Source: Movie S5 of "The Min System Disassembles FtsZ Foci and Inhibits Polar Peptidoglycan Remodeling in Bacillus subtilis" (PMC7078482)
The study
The authors grow B. subtilis in a microfluidic device whose narrow channels (1.0 to 1.6 µm wide) confine growth to a single line, and film it by fluorescence microscopy. They compare wild type with a mutant of the Min system, looking at cell division, the division protein FtsZ and the cell wall.

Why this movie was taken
It is the wild-type half of a cell wall pulse-label experiment. The strain (DK4393) cannot make flagellin or biofilm polysaccharide, but its Min system is intact. Red (false colour) is mCherry in the cytoplasm. Green (false colour) is BADA, a fluorescent D-amino acid built into peptidoglycan during synthesis or remodelling. Cells got BADA for 4 min, then dye-free LB medium for 8 min, before imaging resumed. One view shows several channels, both colours overlaid; 37°C, 60 frames, one every 2 min, about 120 min. No scale bar given.

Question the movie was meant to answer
After the pulse, where along the cells is the peptidoglycan label, and what happens to it over time as the cells grow and divide?

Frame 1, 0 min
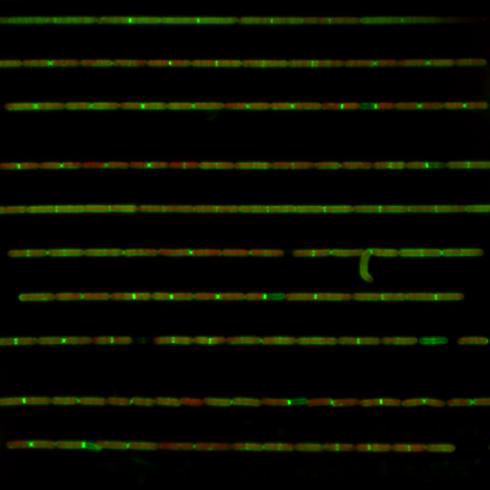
Each channel holds a single file of *Bacillus subtilis* rods that share one growth axis, with mCherry filling the living cytoplasm and BADA marking peptidoglycan built or remodelled during the 4-min pulse. From other work, the rods elongate by inserting wall along their cylinders, guided by MreB filaments. They divide when FtsZ assembles a ring at midcell and recruits synthases that build a cross-wall, which hydrolases, mainly LytF, CwlS and LytE, later split into two new poles (PMC10653849). The Min system, intact here, blocks further division next to those fresh poles. With BADA washed out, wall made from now on should be unlabelled, so the movie can show whether pulse-labelled material stays put, spreads or is lost.

Eight minutes into the chase, the cells carry most label at division sites: sharp bands cross many rods near their middle, as expected if septa were the most concentrated sites of synthesis. The side walls hold a fainter signal that is fairly even along each cell but differs between neighbours. In the fifth file it drops by about a third across one band-free junction, so adjoining cells can differ in how much label they took up or kept. Some bands sit at narrowed junctions and look X-shaped, probably septa already splitting into poles, whereas many other cell ends carry little label and probably predate the pulse. A few short cells have labelled walls but almost no mCherry; they have probably lysed, leaving wall shells.

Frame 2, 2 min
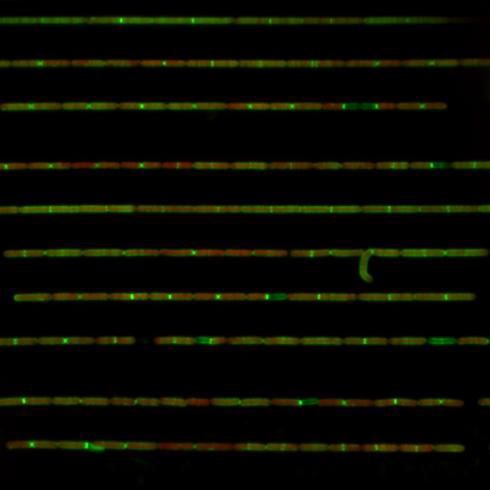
The living cells keep elongating, and the labelled septa ride along without visibly widening. Files lengthen by roughly 2-5% in 2 min and push outward, so distances between bands grow while each band stays sharp. Septal peptidoglycan therefore seems to stay put, while new, unlabelled wall is probably being inserted along the cylinders between bands. It is too early to judge whether side-wall label is thinning.

Two more compartments have abruptly lost mCherry. In the third file, the neighbour of an existing shell emptied. In the eighth, half of a banded cell emptied while the half across the band kept its mCherry, so that labelled cross-wall was already closed and had separated the two cytoplasms. Labelled wall persists in both and the older shell in the eighth file has not lengthened, which supports lysis; what triggered it is unclear. The terminal cell pair of the third file has separated and left, and a gap has opened in the ninth, as cells disconnect and are pushed along.

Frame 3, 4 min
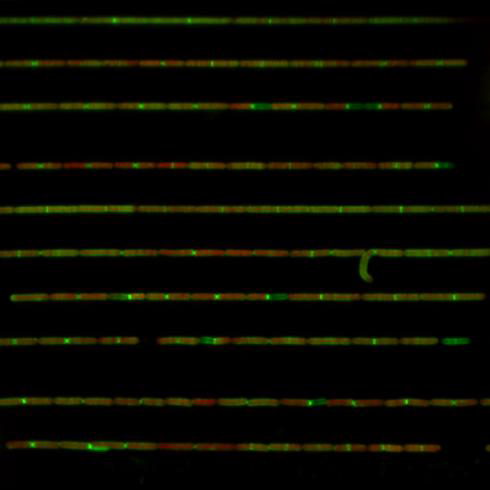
The living rods keep extending their cylinders: distances between labelled septa in the fifth and seventh files grow about 4-5% in 2 min, which would double length in roughly 30 min. The septal bands stay narrow, as expected if new wall goes in between them and not through them. Emptied shells in the seventh and eighth files kept their length, consistent with elongation needing a living cell. Their retained label shows wall outlasting cytoplasm.

Two more compartments have lost mCherry, one in the third file and one in the seventh. Each lies directly beside a bright septum whose other half stays full. This again shows closed cross-walls confining the loss to one sister; why one sister fails remains unclear.

Terminal cells have left the second, fourth, eighth and tenth files, so file growth and weakened junctions are releasing cells. A band near the end of the third file now looks faintly double, possibly a septum beginning to part into two labelled poles.

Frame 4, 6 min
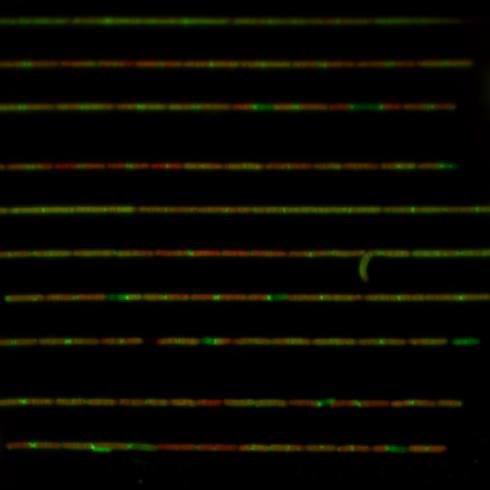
A splitting septum in the ninth file appears to have finished separating. At 4 min an X-shaped labelled junction joined its last two cells. The outer cell has now gone, and the one left behind ends in a pole that still carries BADA. This supports reading X-shapes as cross-walls being cleaved by hydrolases, with septal peptidoglycan passing into the new pole.

Living rods elsewhere keep elongating, as septa in the fifth and seventh files move another 3-4% apart. The bands look softer throughout, but this frame is slightly out of focus, so neither spreading nor label loss can be inferred.

Two compartments in the tenth file lost mCherry, each beside a labelled septum whose opposite sister stayed full, so losses continue at newly divided cells. The shell in the ninth file has tilted out of line and a full neighbour now overlaps its end. Probably, without turgor, it yields as growing cells push on it.

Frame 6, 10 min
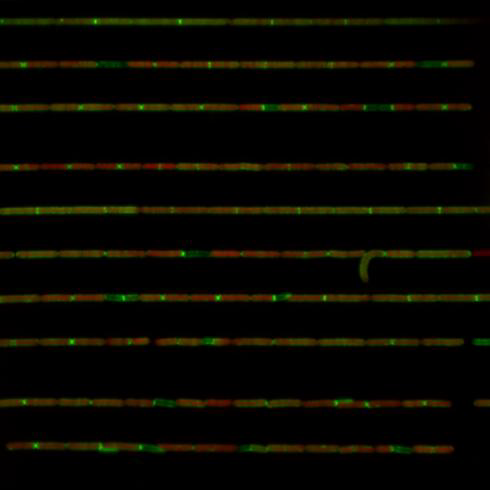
Septal peptidoglycan has stayed where it was made. With focus restored, the division-site bands are again narrow, so the softening at 6 min was optical and not label spreading. Between them, cylinders keep elongating: septa in the fifth and seventh files move about 7-11% apart in 4 min, a doubling time of roughly 27-40 min.

Many septa, clearest in the third file, now have an X-shaped outline, as expected if hydrolases are cleaving them from the rim inward. Others, as in the fifth, remain straight cross-walls. In the sixth file a banded pair separates after 8 min, leaving a labelled pole. The mCherry-only cell beside it may be the sister, caught moving out between the two colour exposures.

Compartments also empty in the second, sixth, ninth and tenth files. In the seventh, the sister across a shell's septum has emptied too, so surviving the first loss does not guarantee survival. Shells are beginning to give way to growth: the third file's two have lost roughly 20-30% of their length since 4 min, and the seventh file's older one tilts and is overlapped by its neighbour. All keep labelled side walls.

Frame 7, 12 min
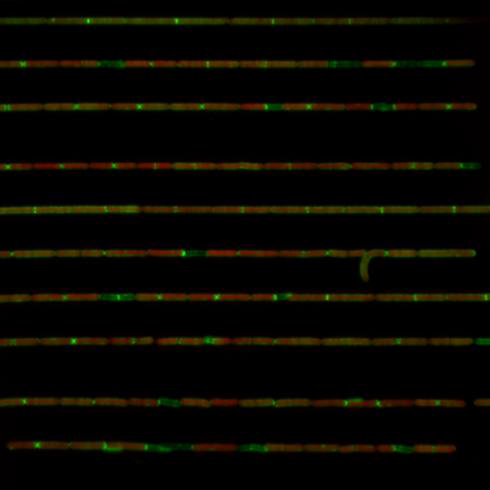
The living rods keep inserting wall between their septa. Band-to-band distances in the fifth and seventh files grow another 3-5%, while the BADA bands stay narrow and in step with their cells. This growth also pushes the eighth and ninth files outward, nearly closing the gaps near their ends. The detached mCherry-only cell in the sixth file is gone, which supports its having been a sister on its way out.

Two more compartments in the second file and one in the tenth have lost mCherry. Each adjoins a septum whose opposite sister is still full, so closed cross-walls again limit the loss.

Shells continue to shorten: those in the second and sixth files and the outer one in the third span roughly 15-20% less. Probably the wall recoils without turgor, or growing neighbours squeeze or overlap it. The seventh file's shell pair, newly emptied, has not shortened. All retain BADA, so emptying has not rapidly removed the labelled wall.

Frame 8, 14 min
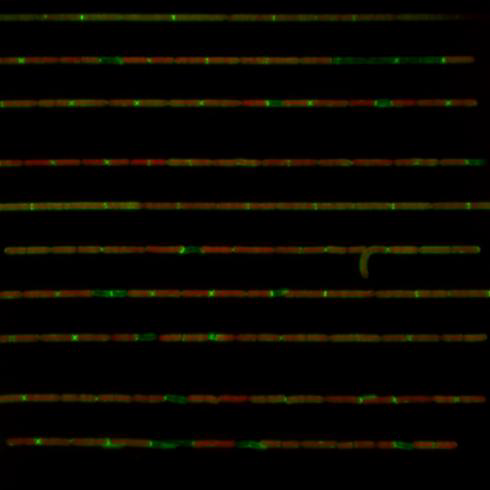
Dying and growing cells now trade length within a file. In the third file, the living cells on both sides of the outer shell elongate by about 4-5%, yet the file's end barely moves while the shell shortens by roughly a quarter. This favours growing neighbours squeezing or overlapping a wall without turgor.

In the second file, the full cell between two emptied stretches has lost mCherry too, joining them into a longer run. Its sister had already emptied, so this is a delayed second loss. A banded cell in the eighth file also empties while its sister stays full.

In the sixth file, the bright septal label beside the shell has become a tilted, curved cap at the living cell's end, probably as the shell shifts and the septum becomes a pole. A cell has also left that file's opposite end, near a former band. Terminal compartments have left the eighth and ninth files. In the fifth, BADA bands remain narrow as they move apart.

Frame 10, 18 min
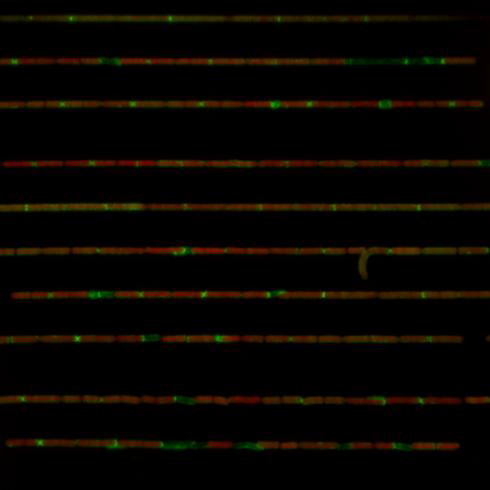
The living rods keep inserting wall along their cylinders. BADA bands in the fifth file move about 7-10% farther apart in 4 min yet stay narrow, as expected for a doubling time of 30-35 min and stable septal peptidoglycan. In the ninth file, mCherry breaks sharpen where there is no bright band. These are probably newer cross-walls closed after the pulse, made from unlabelled precursors.

A labelled septum near the ninth file's outer end parts at 16 min and seems to leave BADA on both facing poles. By 18 min the inner sister has detached as well.

Empty walls yield further. The seventh file's shell pair, which had kept its length, now shortens by about a quarter, nearly all in one half, which brightens as labelled wall bunches up. The third file's shells also compact. Growing neighbours are probably crushing walls that lack turgor. Two more compartments empty in the tenth file. One was half of a cell with no bright midcell band, so an unlabelled closed cross-wall probably protected the other half.

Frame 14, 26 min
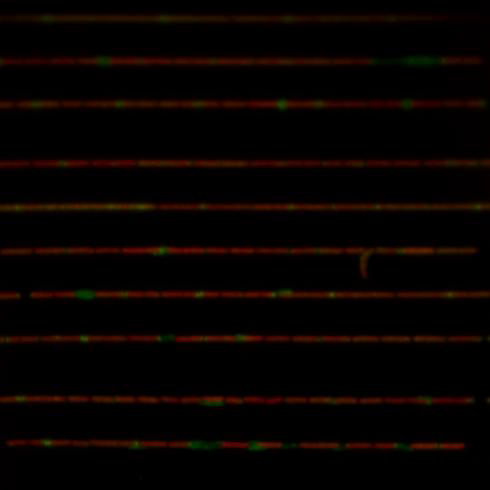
The living cells keep inserting wall between their labelled septa: spacings in the fifth file grow about 16-19% in 8 min, a doubling time near 33-35 min. The BADA bands remain narrow through 22 min. Focus then drifts, so their later softness and dimness say nothing reliable about label loss.

Division-site peptidoglycan is being inherited by poles. The third file's outermost X-shaped septum parts by 20 min, and the cell left behind still carries its labelled tip at 26 min. A septum in the ninth file separates by 24 min with BADA on both facing poles. In the eighth, a septum appears as two close lines while still in focus, probably two poles coming apart.

Empty walls keep yielding to growth. The second file's long run shortens by about 30% as its inner neighbours advance, the seventh's pair merges into one compact shell, probably telescoped, and the ninth's shell slides alongside a full cell. Only one clear new loss occurs, in the tenth file by 20 min, so losses may be slowing.

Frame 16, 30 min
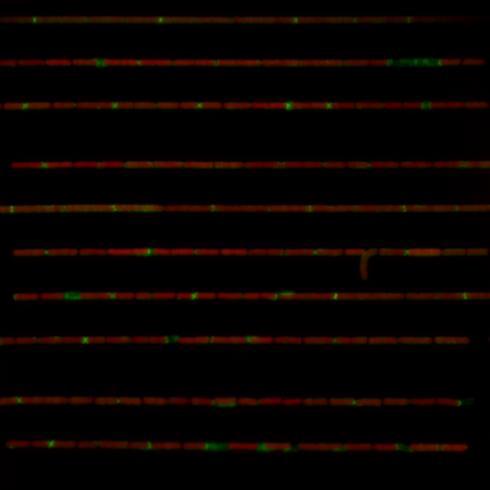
The septal peptidoglycan is still in place. With focus restored, BADA bands are again narrow, so their softening at 26 min was optical. In the fifth file they have moved 7-11% apart in 4 min, matching a 33-35 min doubling time. Many sharp mCherry gaps elsewhere lack bright bands, strengthening the case for cross-walls built after the pulse.

Real fading is also under way in the side walls. The total label along the fifth-file cylinder between two bands, which growth alone would not change, is roughly half its starting value. Emptied shells in the seventh and tenth files have likewise dropped to between a third and a half of what they held soon after emptying. A shell neither grows nor builds wall, so bleaching or chemical loss of the label, and not only dilution, is probably at work.

Labelled septa also persist as poles. In the seventh file, growth closes a gap by 28 min, then the outer cell leaves by 30 min, exposing a pole that still carries BADA. Terminal cells also leave the fourth, sixth and eighth files.

The second file's long empty wall shortens by another 25%, its inner edge pushed outward by growing cells while its outer edge holds. At the ninth file's outer end, a full compartment beyond a labelled septum gives way to a short, dim remnant, probably a lysed and collapsed sister.

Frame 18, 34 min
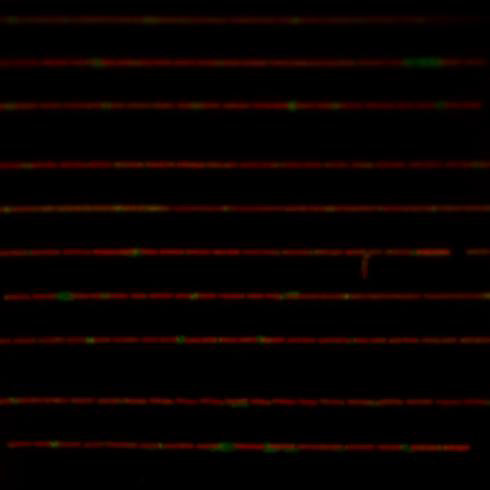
Living cells keep building unlabelled wall between their BADA-marked septa: band spacings in the fifth and seventh files grow about 7-11% in 4 min, so elongation has not slowed. Focus drifts again by 34 min, so the softer bands do not show label spreading.

The tenth file shows where this growth can go when empty walls are present. Living cells between two of its bands lengthen by about 8%, yet neither file end moves much. Instead the largest shell shortens, and a full cell slides past another, closing the space beside it. The second file's emptied wall loses over a third of its length as inner cells advance, again with its outer edge held. Walls without turgor probably act as crushable spacers.

A terminal cell leaves the third file by 32 min, and a gap opens near the sixth file's end by 34 min. Neither junction carried a bright band, so these were probably older poles or septa built after the pulse. No new cytoplasmic loss is clear.

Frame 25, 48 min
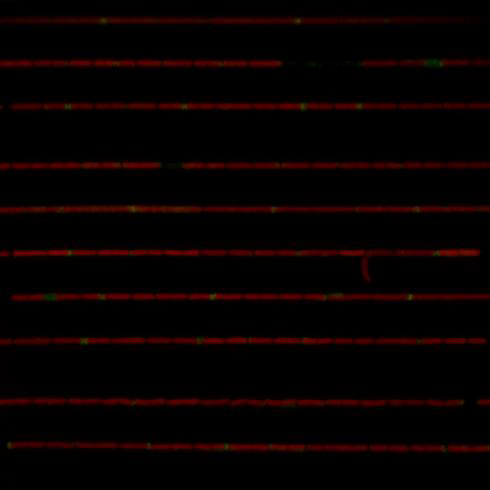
The living cells still add wall between their labelled septa: band spacings in the fifth file grow about 30% in 14 min, a doubling time near 36 min. With focus back, the bands are still narrow.

Losses resume. One fourth-file compartment empties over 40-42 min and a stretch of several in the second file over 42-44 min. Their walls carry only traces of BADA, whereas shells that died early still look bright. Compaction explains most of that contrast. The early shell in the second file has lost over half of its total label since 34 min, yet holds the rest in a small fraction of its original length. Spread back out it would be less than twice as bright as the new shells, and one doubling of growth before death could account for that. Bleaching or release of the label, known wall turnover of about 50% per generation (PMC10653849) and trimming of terminal D-amino acids (PMC11492190) could all add to the general loss.

Septal wall is being shared between daughters. In the fourth file a labelled septum now shows as two marks flanking a dark mCherry gap, one on each facing pole. In the tenth, an X-shaped septum parts by 46 min, leaving a BADA-capped pole. Old shells keep collapsing: the second file's loses over half its length, and the tenth's largest is now a narrow band.

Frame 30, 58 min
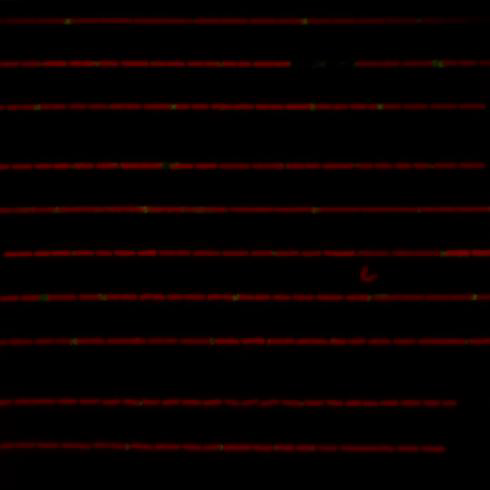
The living cells go on adding wall between their pulse-labelled septa. BADA bands in the third, fifth, seventh and eighth files move about 16-24% farther apart in 10 min, a doubling time of roughly 33-45 min, perhaps slightly slower than before. The bands stay narrow but most weaken by roughly 15-40%. mCherry brightness is steady over the same frames, so a change in overall exposure is unlikely; bleaching or real loss of label remains.

The fourth file tests the compaction idea. Its newly dead shell, which held only traces of BADA, shortens to about a quarter of its length and becomes more visibly labelled by 54 min, with no further pulse, although its total label does not rise. Squeezing therefore concentrates label already in the wall. The late shell in the second file shortens about 20%, now from both sides.

In the tenth file, a labelled septum parts at 50 min, leaving BADA on the inner cell's pole, and that terminal cell is later shed too. Beside the sixth file, the cell arm that has projected out of the line since the start comes free by 54 min and bends into a hook, probably at a septum, since channel confinement no longer keeps it straight. No new cytoplasmic loss is clear.

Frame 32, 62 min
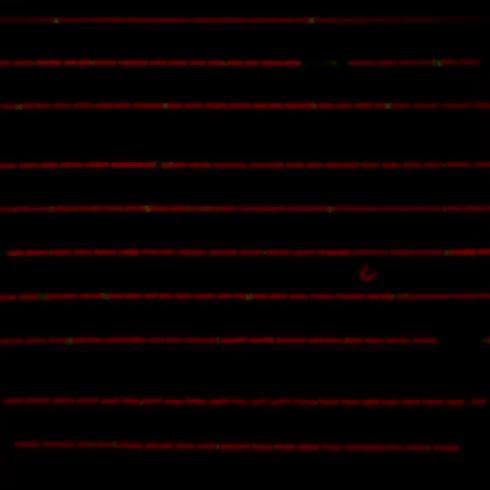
The living cells are still adding unlabelled wall between their pulse-labelled septa. Most BADA band spacings in the first, third, fifth and seventh files grow 6-9% in 4 min, a doubling time near 35-45 min. The bands stay narrow, so the septal peptidoglycan is still not spreading.

A compartment near the eighth file's outer end probably lysed between 60 and 62 min. Its mCherry vanishes, leaving a gap about as long as the compartment, while the cell beyond stays in place with BADA on its facing end. That position argues against the missing cell having slid out of the file. No wall is visible in the gap, as expected if growth has diluted its side-wall label.

The second file's empty stretch shortens by another 25%, with living cells advancing from both sides. Terminal cells leave the second, sixth, ninth and tenth files, and the ninth's outermost cell pulls away at a junction without a bright band, probably a septum built after the pulse.

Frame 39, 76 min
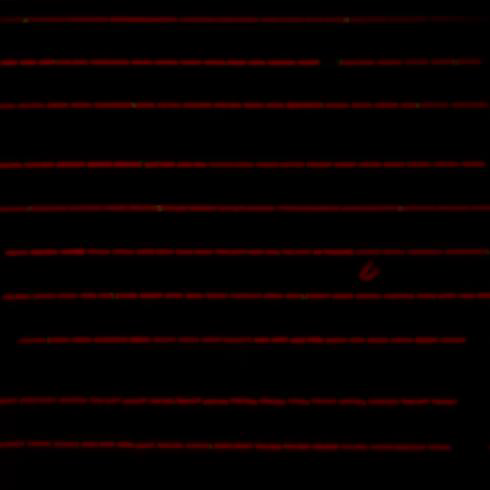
The living cells keep adding unlabelled wall between old division sites. BADA spacings in the first, third, fifth and seventh files grow about 26-36% in 14 min, a doubling time of roughly 32-42 min. The surviving marks stay narrow but fade; bleaching or slow wall turnover could each contribute.

Labelled poles stay with the cells that inherit them. In the seventh file, a junction beside a bright BADA mark opens by 66 min, and the outer cells leave by 72 min, exposing a labelled tip. In the sixth, the outer cells leave at a labelled junction by 74 min, again exposing a BADA-bearing pole.

The second file's empty stretch shortens by about 60% as living cells advance from both sides, and growth almost closes the fourth file's shell gap. Outside confinement, the hooked cell folds further and grows: its projected area and its total mCherry both rise about 40%, a pace close to that of the confined cells.

In the eighth file, the cell beyond the gap is gone by 64 min, as expected for a terminal cell with nothing left joining it to its file.

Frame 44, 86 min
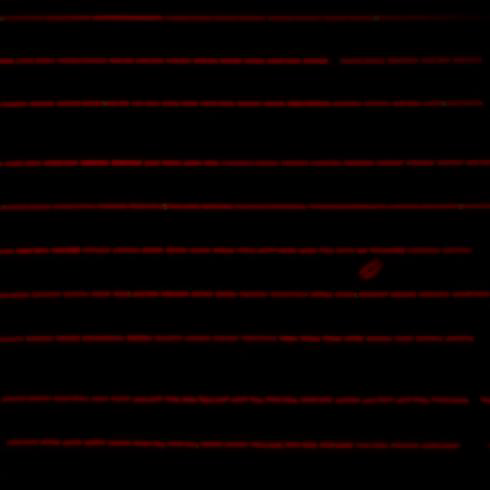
Most living cells keep adding unlabelled wall between old division sites: BADA spacings in the first, third and fifth files grow about 17-25% in 10 min, a doubling time of roughly 31-45 min. Growth is not universal, however. One long, mCherry-rich compartment in the first file gains only about 7%, and two in the fourth file, lying beside the crushed shell of the cell lost at 42 min, together gain about 11%. The eighth file has almost no visible label, yet it lengthens about 4% from 76 to 78 min, pushing outward at both ends before it sheds terminal cells. Cells descended largely from unlabelled wall therefore grow about as fast as those beside labelled sites.

Only a few junctions still carry BADA. The remaining marks are narrow, so the label is not spreading, but they are fainter; bleaching and slow turnover remain possible. Most other junctions were probably built after the pulse.

The second file's empty stretch shrinks by about 40%, mostly as inner cells advance. Terminal cells leave the third and sixth files, and one pulls away in the ninth at an unlabelled junction. Outside confinement, the hooked cell folds into a tight hairpin with its arms touching by 78 min and keeps growing, its area rising nearly 20% by 86 min. No new cytoplasmic loss is clear.

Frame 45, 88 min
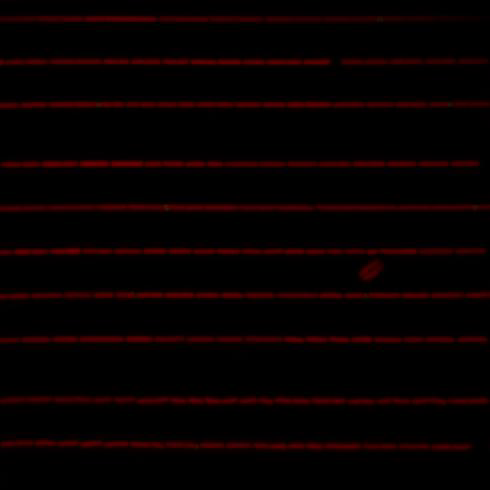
Most living cells keep inserting unlabelled wall along their cylinders at an undiminished rate. The surviving BADA marks in the third, fifth and seventh files move about 3-4% farther apart in 2 min, matching the earlier doubling times. The tenth file, almost without visible label, also lengthens by at least 4% and pushes outward at both ends.

In the fifth file, the clearest break in mCherry lies roughly midway between two old labelled sites, and it is not new. It can be followed back to the band-free junction present at 0 min, where the side-wall label drops between two neighbours. It is therefore an old boundary whose septum was built before the pulse, and its two cells have stayed joined end to end while the wall between them and the flanking marks lengthened several-fold.

The fourth file sheds a terminal cell, and the cells beyond the gaps in the ninth and tenth files disappear past the outer ends. The second file's gap barely narrows, but 2 min is too short to say its compaction has stalled. No cytoplasmic loss is clear.

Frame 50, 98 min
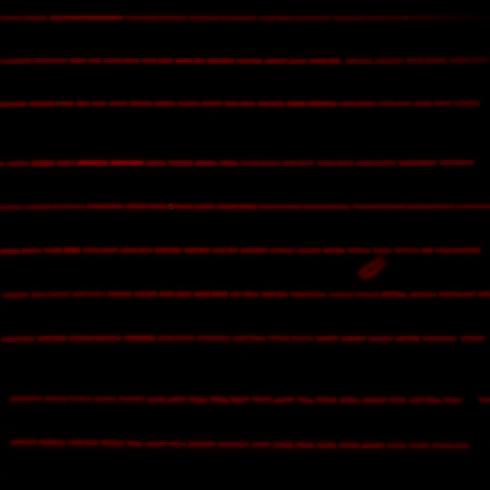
Most living cells continue inserting unlabelled wall along their cylinders. In the first and fifth files, distances from surviving BADA marks to identifiable junctions grow about 20-27% in 10 min, a doubling time of roughly 29-38 min. The two mCherry-rich compartments in the fourth file lag further, together gaining only about 6%, while their mCherry brightens by roughly 10%, as expected if synthesis continues with little dilution. The fifth file's remaining mark is still narrow, whereas its outer mark was carried out of view. Growth and export therefore help empty the field of label, alongside possible bleaching or slow turnover.

The fifth file's old band-free break stays distinct and moves with the cells, so an older septum can still hold two cells together after several rounds of growth. In the tenth file, an outer cell pulls away at 92 min and is gone by 94, while the exposed file lengthens about 4% in 2 min. Gaps open similarly in the eighth and ninth files by 98 min, probably as finished septa release their cells.

The second file's gap narrows by half or more. Outside confinement, the hairpin cell lengthens, its area rising by about a quarter. No new cytoplasmic loss is clear.

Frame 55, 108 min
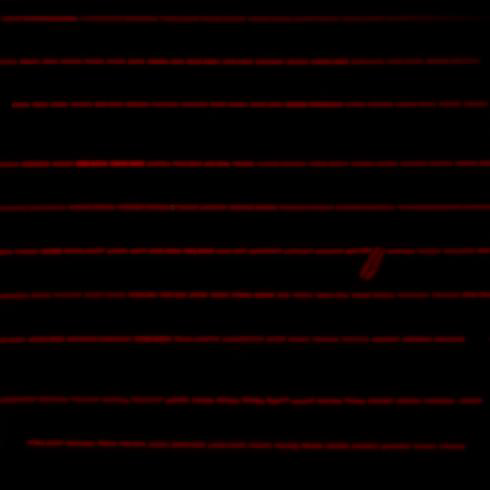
Most living cells keep inserting unlabelled wall, but the slow compartments have almost stopped. In the fifth file, the distances from the surviving BADA mark to two junctions grow 21-24% in 10 min, a doubling time of about 32-36 min, and the mark stays faint and narrow. In contrast, the two mCherry-bright compartments in the fourth file and the bright one in the first lengthen by only about 3-5%, while nearby cells gain roughly 16-26%. They keep their cytoplasm, so they have not lysed. The fourth file's pair brightens by another 7%, probably because mCherry accumulates with little dilution. The first file's bright cell is still carried outward by its growing neighbours.

The second file's gap closes to a plain junction, so its empty wall is now crushed or overlapped beyond detection. Terminal cells leave the third, sixth, eighth, ninth and tenth files, in the tenth after a gap opens at an unlabelled junction. The unconfined hairpin swings against the sixth file, where the overlap hides any further growth.

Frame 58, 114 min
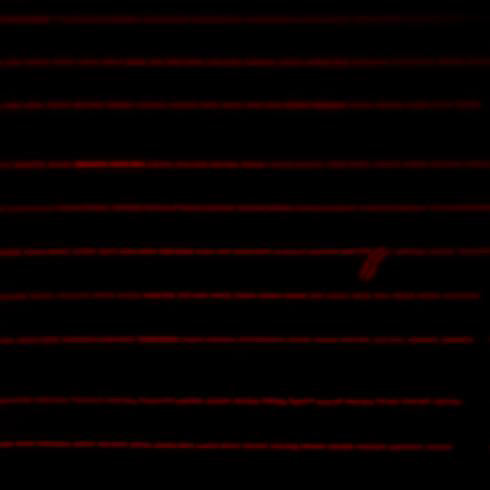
The two mCherry-rich compartments in the fourth file still barely elongate and remain unlysed. Over 6 min their joint length grows by about 2-4% and they stay in place, while cells on either side lengthen roughly 10-15% and move outward away from them. They may be wedged, but that cannot be tested here.

Other cells keep adding unlabelled wall: a run of compartments in the fifth file gains about 12%, a doubling time near 36 min, and the tenth lengthens 4-5% from 108 to 110 min. The fifth file's last BADA mark is no longer distinguishable, but focus softens at 114 min, so this does not establish label loss.

Export continues, with terminal cells leaving the third, fourth, seventh, eighth and tenth files and two successively leaving the ninth. In the eighth, a dim cell fades further, yet it has lengthened about 15%, so lysis is not established.

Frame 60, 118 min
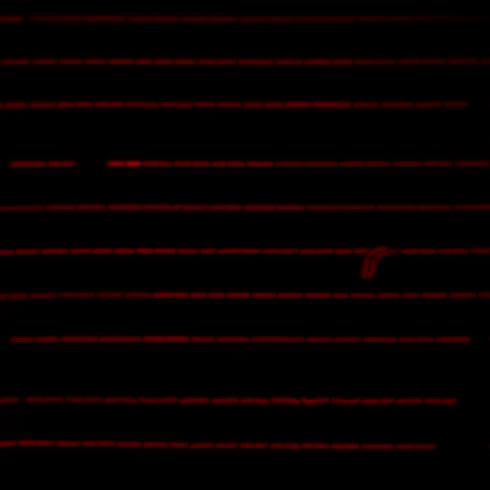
The slow growth of one fourth-file cell has ended in probable lysis. Between 116 and 118 min the mCherry-rich compartment nearer the outer end empties completely, while the cells outside it stay in place, so it did not slide away. Its partner moves toward the gap and shortens by roughly 10%, probably pushed by growing neighbours once the emptied cell stopped resisting. The partner's two halves are divided by a constriction already visible by 94 min. The half farther from the gap is now brighter than before and the half beside it slightly dimmer, so compression is likely and partial leakage is possible. No labelled shell is visible, as expected once growth and fading have removed the side-wall label.

Most cells continue to insert unlabelled wall: a fifth-file run gains about 8% in 4 min, a doubling time near 36 min. Terminal cells leave the third, fourth, eighth, ninth and tenth files, while junctions open in the first and ninth.

Even with sharper focus, no clear BADA band remains. Septal label stayed narrow and passed to poles while it was traceable; export helped clear it, but bleaching and turnover remain unresolved.

